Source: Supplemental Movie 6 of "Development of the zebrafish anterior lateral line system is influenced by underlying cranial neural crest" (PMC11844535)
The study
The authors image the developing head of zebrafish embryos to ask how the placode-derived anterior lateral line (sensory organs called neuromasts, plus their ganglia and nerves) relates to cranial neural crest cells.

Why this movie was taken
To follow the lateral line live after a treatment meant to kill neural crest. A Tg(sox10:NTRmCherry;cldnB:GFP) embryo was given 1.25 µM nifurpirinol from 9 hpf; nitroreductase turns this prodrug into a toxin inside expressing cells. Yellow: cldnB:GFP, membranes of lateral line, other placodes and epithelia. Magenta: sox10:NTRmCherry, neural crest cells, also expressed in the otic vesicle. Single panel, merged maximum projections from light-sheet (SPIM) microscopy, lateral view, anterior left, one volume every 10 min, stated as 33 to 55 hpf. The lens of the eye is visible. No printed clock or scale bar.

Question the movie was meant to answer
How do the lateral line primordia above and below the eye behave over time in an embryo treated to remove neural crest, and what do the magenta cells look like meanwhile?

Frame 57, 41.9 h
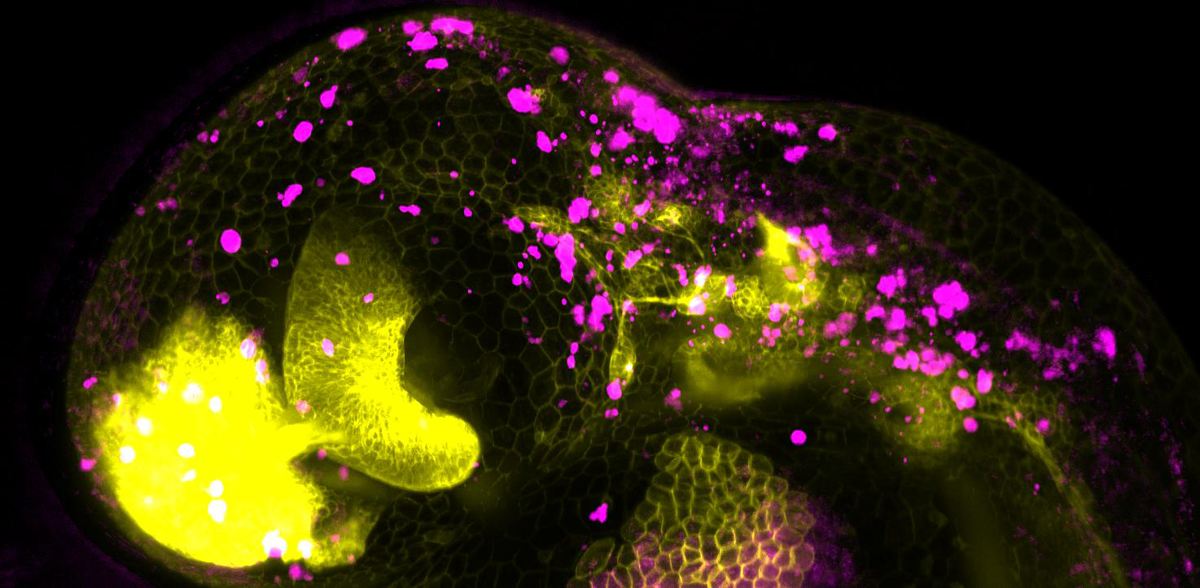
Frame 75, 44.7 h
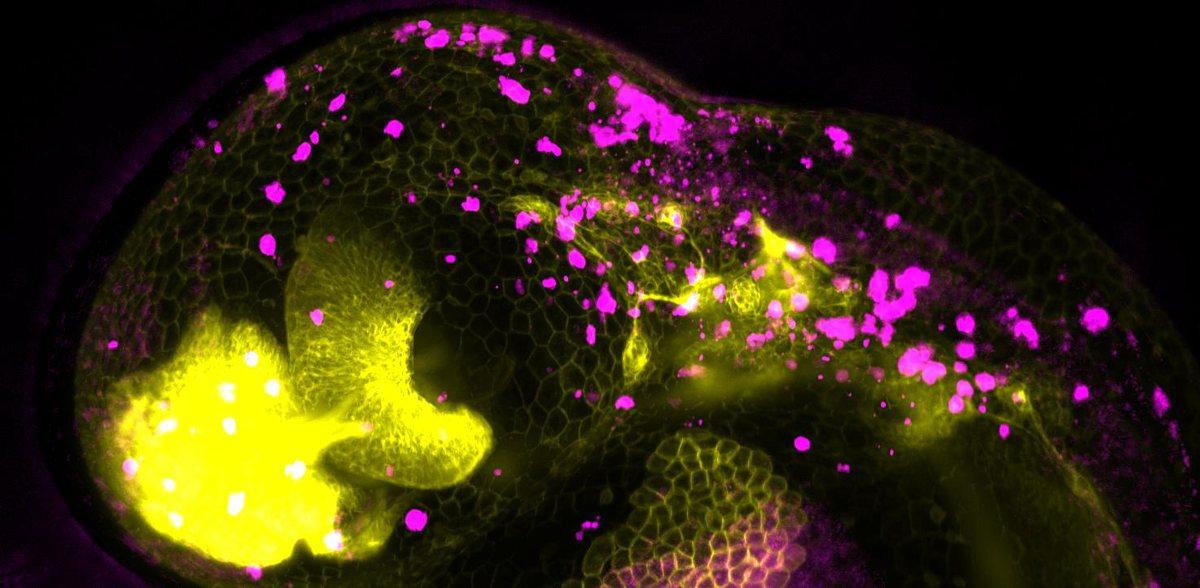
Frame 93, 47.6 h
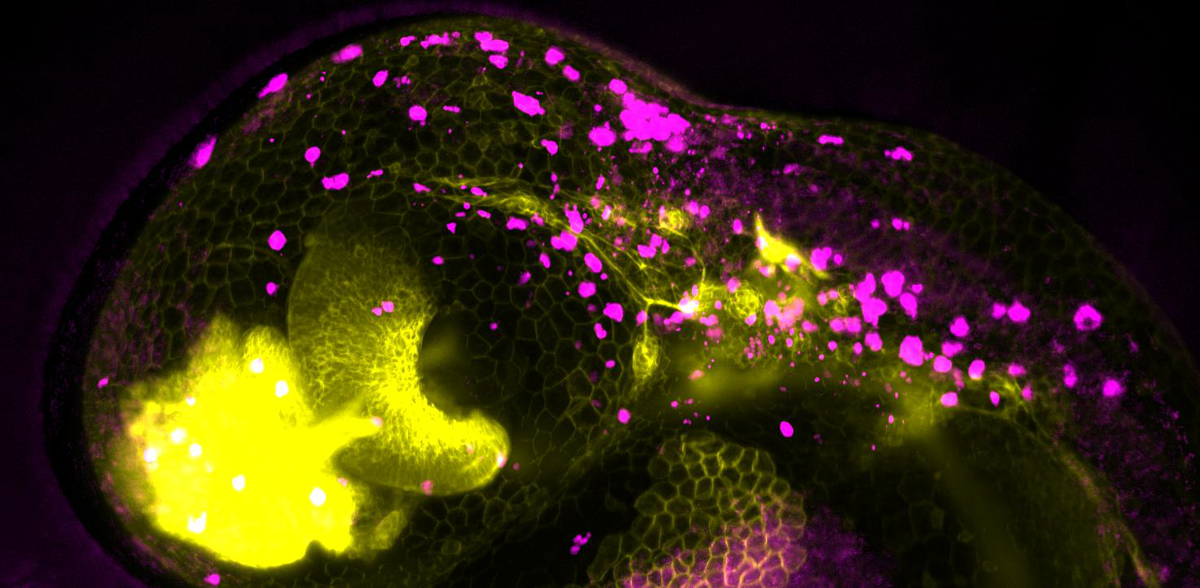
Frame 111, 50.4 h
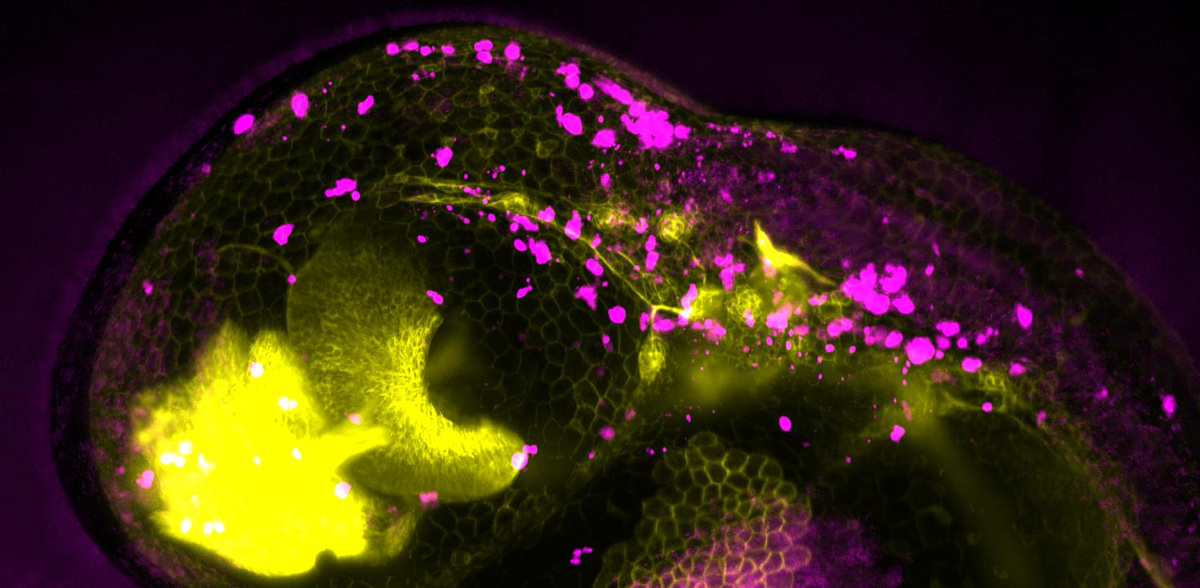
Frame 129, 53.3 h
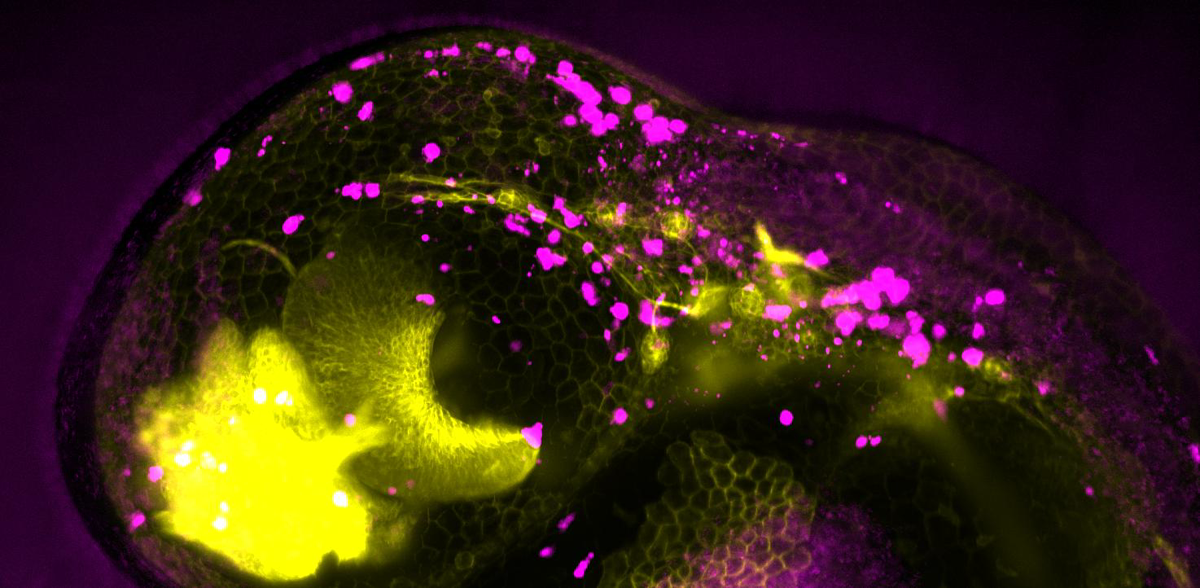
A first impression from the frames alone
The stalled infraorbital cluster may be drawn back toward the ganglion as its stalk shortens. Seen: around 40 to 42 h the lower group is a long hanging column or teardrop. By 50 to 55 h it is a compact knob closer to the fork, with a visibly shorter stalk. The notes record only a lack of advance. Inference: without a forward substrate or cue, the group may lose its leading protrusions and be pulled back by stalk tension, or it may compact into a rosette that shortens the whole structure. Head straightening and projection could also shorten it.

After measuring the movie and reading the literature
Lower sense-organ cluster rounds up, barely retreats
In one zebrafish embryo whose neural crest was killed, the stalled cluster of sensory precursors below the eye condenses into its first sense organ, and in projection its centre also comes several micrometres closer to the nerve fork; whether anything pulls it there is untested.

What could not be tested comes first. There is no depth information, no stalk cut, no protrusion marker and no second treated time-lapse, so why the cluster nears the fork is unknown. Everything below concerns one cluster in one treated embryo (1 of 1).

The lower cluster is the ventral infraorbital primordium, which descends behind the eye and stops. The green-only media-3 is the same recording as the main movie and matches Fig. 8 of the paper, so this is the crest-ablated embryo.

The first reader was right that a column becomes a compact knob. Between about 41 and 54 h the body shortens from 63 to 41 px and its projected area falls by a third. A thin stalk and a dense body separate, then the body rounds. The authors describe this as condensation of neuromast IO4, with migration stalled by 46.3 hpf. IO4 condenses in 2 of 2 untreated embryos too.

The shorter stalk is a weaker claim. It is about 35 px from 42 to 49 h, while the body condenses, then 29 px, then about 32 px. The cluster's centre does come nearer to the fork, from 61-64 to 50-52 px, about 6-9 um at 0.7 um/px (scale inferred), and drifts back slightly at the end.

Several measurements favour regional deformation. The fork-to-ganglion nerve nearly halves in projection, 67 to 37 px, and the O1-to-fork height drops about 10 px. Tissue below and behind the cluster rises 9-20 px while skin in front sinks. The cluster's horizontal shift equals that of the tissue.

Several go against it. Rounding about a fixed centre would push the neck away from the fork, but it came nearer. The tissue field predicts about 1 of the centroid's 10 px rise, with a 5 px error. Fork-to-yolk height grew rather than shrank. In the untreated SPIM embryo, IO4 and the nerve apex rise together, about 16 and 21 px, so there was no approach; that is one embryo, with patchy nerve detection.

My judgement: ordinary condensation of the first infraorbital neuromast within deforming tissue, about 0.7. Stalk tension remains possible at about 0.12. Loss of leading protrusions cannot be judged. The main event is in the source paper; only the small approach is unmentioned in the passages I read. Figs 6 and 7, which show other treated specimens, were not opened.

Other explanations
1. Stalk tension draws the cluster back, about 0.12; untested. For: excess rise and a nearer neck; no approach in 1 of 1 measured untreated embryo. Against: the stalk stayed at 35 px through most of the condensation and lengthened at the end; the excess rise is under twice the error; one embryo; no recoil test.
2. Pure rounding with a fixed centre, about 0.03. Against: centroid-to-fork fell from 61 to 50-52 px.
3. Pure rotation, projection or passive carriage, about 0.1. For: fork-to-ganglion shortens 67 to 37 px; tissue below and behind rises as much as the cluster. Against: interpolated movement underpredicts the rise by about 9 px, though skin may not report the deeper layer; and the body does round, which this leaves out.
4. Loss of leading protrusions: not testable here. A tapered tip at frames 36-48 becomes rounder, which ordinary neuromast maturation would also give.

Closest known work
Nearest, opened: PMC11844535 (source): same recording in Fig. 8; reports stall and IO4 condensation. What is left as new is only the 6-9 um approach to the fork in one embryo, cause unknown. PMC12824826 (opened, passages): lists IO4 as forming from the migrating IO primordium, citing Iwasaki 2020; normal patterning and later growth, no crest loss. PMC7688310 (opened, passages): posterior line primordium loses lamellipodia and stalls when overlying skin is removed; a different line, no crest removal, no return toward a ganglion described in the passages read. PMC12190344 (not opened, abstract only): mechanics affect rosette number and size in the posterior primordium. Iwasaki et al. 2020 was not found in the search.

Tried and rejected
Automatic body segmentation before about frame 52 fails because the column is continuous with the fork; those frames were not used for lengths. A skin track just right of the cluster overlapped the cluster's edge and was replaced by a forward-backward-checked grid excluding the cluster. Patch tracks of the cluster had 4-5 px forward-backward error, so segmented positions were used. In the untreated SPIM embryo automatic nerve detection was patchy; only its height near x=700 and the IO4 centroid were used, so that comparison is rough. The untreated confocal embryo was judged by eye only.

